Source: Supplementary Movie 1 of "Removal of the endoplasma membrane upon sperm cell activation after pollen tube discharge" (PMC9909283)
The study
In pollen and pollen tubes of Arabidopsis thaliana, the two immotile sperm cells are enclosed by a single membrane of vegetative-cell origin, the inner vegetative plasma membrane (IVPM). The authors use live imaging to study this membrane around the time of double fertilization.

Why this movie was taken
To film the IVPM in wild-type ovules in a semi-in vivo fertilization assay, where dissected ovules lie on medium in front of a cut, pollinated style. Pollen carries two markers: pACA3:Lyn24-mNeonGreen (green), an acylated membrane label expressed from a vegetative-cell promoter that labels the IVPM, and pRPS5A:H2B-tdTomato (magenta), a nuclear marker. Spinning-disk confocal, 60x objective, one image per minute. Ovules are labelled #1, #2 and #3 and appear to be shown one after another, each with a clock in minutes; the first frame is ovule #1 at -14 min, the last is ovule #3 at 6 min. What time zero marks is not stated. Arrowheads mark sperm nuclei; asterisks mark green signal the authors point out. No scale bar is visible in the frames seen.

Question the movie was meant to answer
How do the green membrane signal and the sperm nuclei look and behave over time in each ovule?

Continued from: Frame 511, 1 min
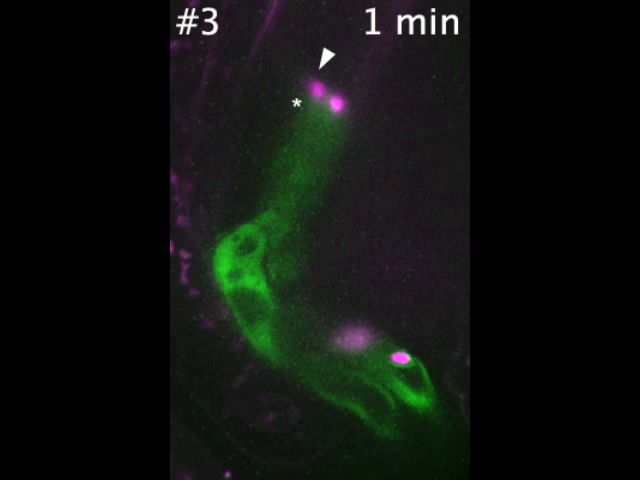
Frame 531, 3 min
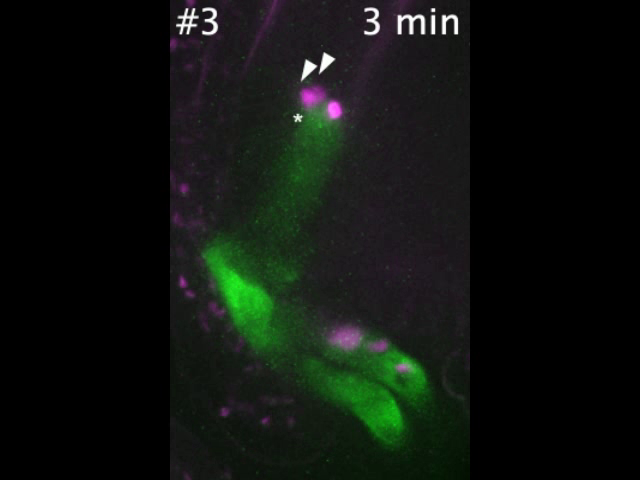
Ovule #3's discharged sperm are still close together, with no visible fusion, and they settle slightly farther back toward the emptied tube as the post-burst recoil slows. At 2 min the paler H2B-tdTomato body is broader, and by 3 min it resolves into two overlapping lobes, each arrowed. These are probably the two sperm nuclei, so the brighter compact body is more likely the vegetative nucleus. The lobes may be starting to part or simply coming into focus. Lyn24 at the asterisk is still faint, with no ring around the sperm, which fits an IVPM already opened but shows no clear fragment.

The hollow # stretch and the vacuolated bend both look evenly filled by 3 min. The neighbouring tube's dark space fills too, so this is probably a focal shift toward the tube surface rather than cytoplasm refilling. In that intact tube, a second small nucleus appears between the large one and the sperm nucleus, completing a germ unit with the vegetative nucleus leading.

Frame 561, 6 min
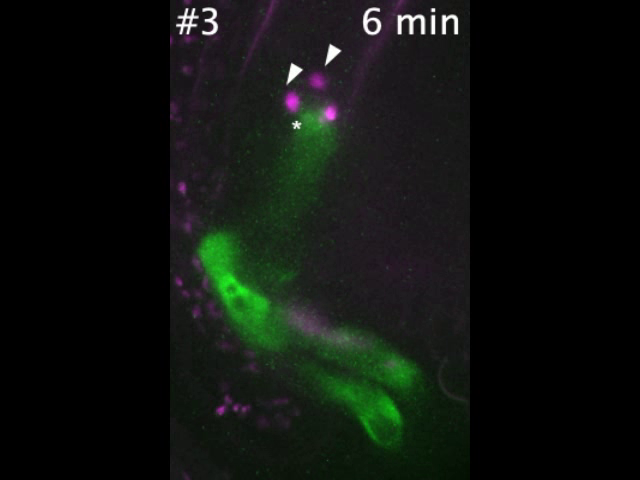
Ovule #3's two sperm separate soon after discharge, probably as they engage the egg and central cell, although neither partner is outlined and fusion is not visible. The overlapping lobes resolve into two nuclei at 4 min. Their spacing widens most by 5 min and slightly more by 6 min, one moving sideways and the other deeper into the ovule, both beyond the small ovule drift. The third, bright H2B-tdTomato body stays at the front of the discharged cytoplasm, supporting its identity as the vegetative nucleus.

Lyn24 concentrates into a compact patch behind the parting sperm, beside the vegetative nucleus, and neither sperm carries a visible rim. As in ovule #2, this favours IVPM left behind, but discharged cytoplasm or other membrane could look alike. Both nuclei stay compact, so decondensation is not evident.

Hollow outlines and vacuole-like spaces return in the discharged tube, supporting a focal shift earlier. In the neighbouring intact tube, the vegetative nucleus stretches forward and blurs while its sperm nuclei fade, probably combining transport with defocus.

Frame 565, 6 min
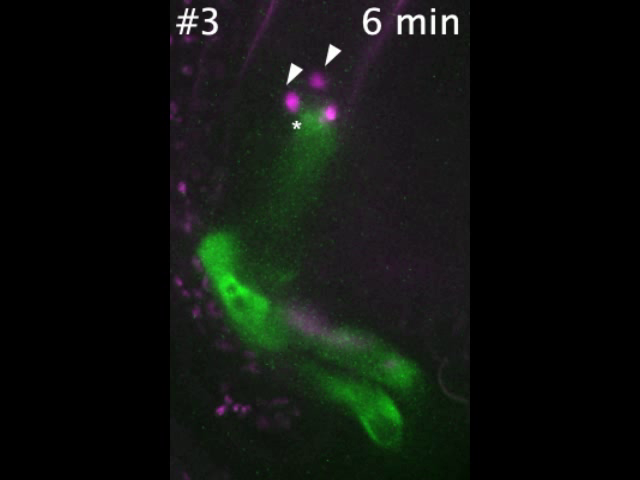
Ovule #3 shows no biological change here: the clock holds at 6 min and every nucleus and Lyn24 patch stays in place, so this cannot be read as a pause in sperm movement. The record ends with the two sperm nuclei apart and still compact, and the Lyn24 patch behind them next to the probable vegetative nucleus.

Across the three ovules, the tube discharges between −1 and 0 min, the sperm stay close together for several minutes, and then they part, by about 4–6 min in #2 and #3 and at 8–9 min in #1. Lyn24 surrounds the visible sperm nucleus before discharge in #2 but lies only to one side by 1 min, when separate fragments are also visible in #1; #3 shows no clear fragments. None visibly travels with the parting sperm. The IVPM therefore probably opens within about a minute of discharge, minutes before the sperm separate, exposing their membranes for fusion. The opening itself falls between frames, and neither fusion nor the female gametes were visible.

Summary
A pollen tube carries two immotile sperm, wrapped by the IVPM, to the ovule. In other Arabidopsis work it bursts in a synergid, and the sperm then fuse with the egg and central cell. Here, tubes in all three ovules stayed intact and advanced before discharge. In #3 the tip barely grew until −6 min, then elongated quickly to −1 min while the sperm nuclei shuttled back and forth. Each tube burst between −1 and 0 min, throwing nuclei deep into the ovule with spreading Lyn24. Turgor probably drove this. The label that had surrounded the sperm was one-sided or fragmented within about a minute in #1 and #2. The discharged contents recoiled slightly in #2 and #3, and the sperm stayed close together for several minutes. They then parted, between 8 and 9 min in #1 and over about 4–6 min in #2 and #3, probably engaging separate female gametes. In #1 one nucleus probably moved deeper by 14 min. Neither fusion nor female gametes were visible.

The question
The movie answers most of it. The sperm nuclei are paired in the tube (#2 at −3 min; #3 from −9 to −1 min), displaced abruptly at discharge, then separated (#1 at 9–14 min; #2 at 4–7 min; #3 at 4–6 min). Before discharge, Lyn24 borders the visible sperm on all sides, fitting a shared IVPM, though tube cytoplasm also carries signal. In #2 that surround is present at −1 min and gone from the outward side by 1 min; in #1 separate fragments lie beside the nuclei from 1 to 7 min. In #3 the change is less clear: no ring after discharge, and a compact patch only by 5–6 min. No rim visibly travels with parting sperm. The IVPM thus probably breaks open at discharge, minutes before the sperm separate. The opening itself falls between frames, and other discharged membrane or defocus remains possible.

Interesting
1. In #3, the sperm nuclei reversed together while the tip kept growing (−4 to −1 min). Back-and-forth sperm movement is known in Arabidopsis tubes, and kinesins linking actin to microtubules have been proposed to drive it (PMC7921805); tubes can also keep growing without nuclei near the tip (PMC8062503). Seeing reversals this late suggests that discharge does not wait for the sperm to settle at the tip. I am fairly confident of the movement, not its cause. Cytoskeletal inhibitors, or mutants that uncouple the vegetative nucleus from the sperm, could test it.

2. Sperm and vegetative nuclei recoiled after the burst in #2 (0–3 min), and slightly in #3. Elastic relaxation of the embryo sac could help place sperm near the gametes. The recoil is clear in #2; its function is a guess. Faster volumetric imaging with female membrane markers and altered osmolarity could test it.

3. In #1, a thin H2B-tdTomato bridge joined one sperm nucleus to the vegetative nuclear body from 1 to 6 min and was gone by 7 min, shortly before the sperm parted. The vegetative nucleus may hold the sperm after the IVPM has opened. The bridge is clear, its role a guess, and it was not seen in #2 or #3. Markers for the vegetative nuclear envelope and sperm membrane could test it.

4. Each ovule had another labelled, apparently intact tube nearby, with nuclei still moving in it after its neighbour discharged. Bursting may need local contact with a receptive synergid, or these tubes may simply be outside the embryo sac or crowded by the assay. I am fairly sure they are separate tubes, least so early on. Synergid markers, *feronia* ovules and sparse pollination could distinguish these.

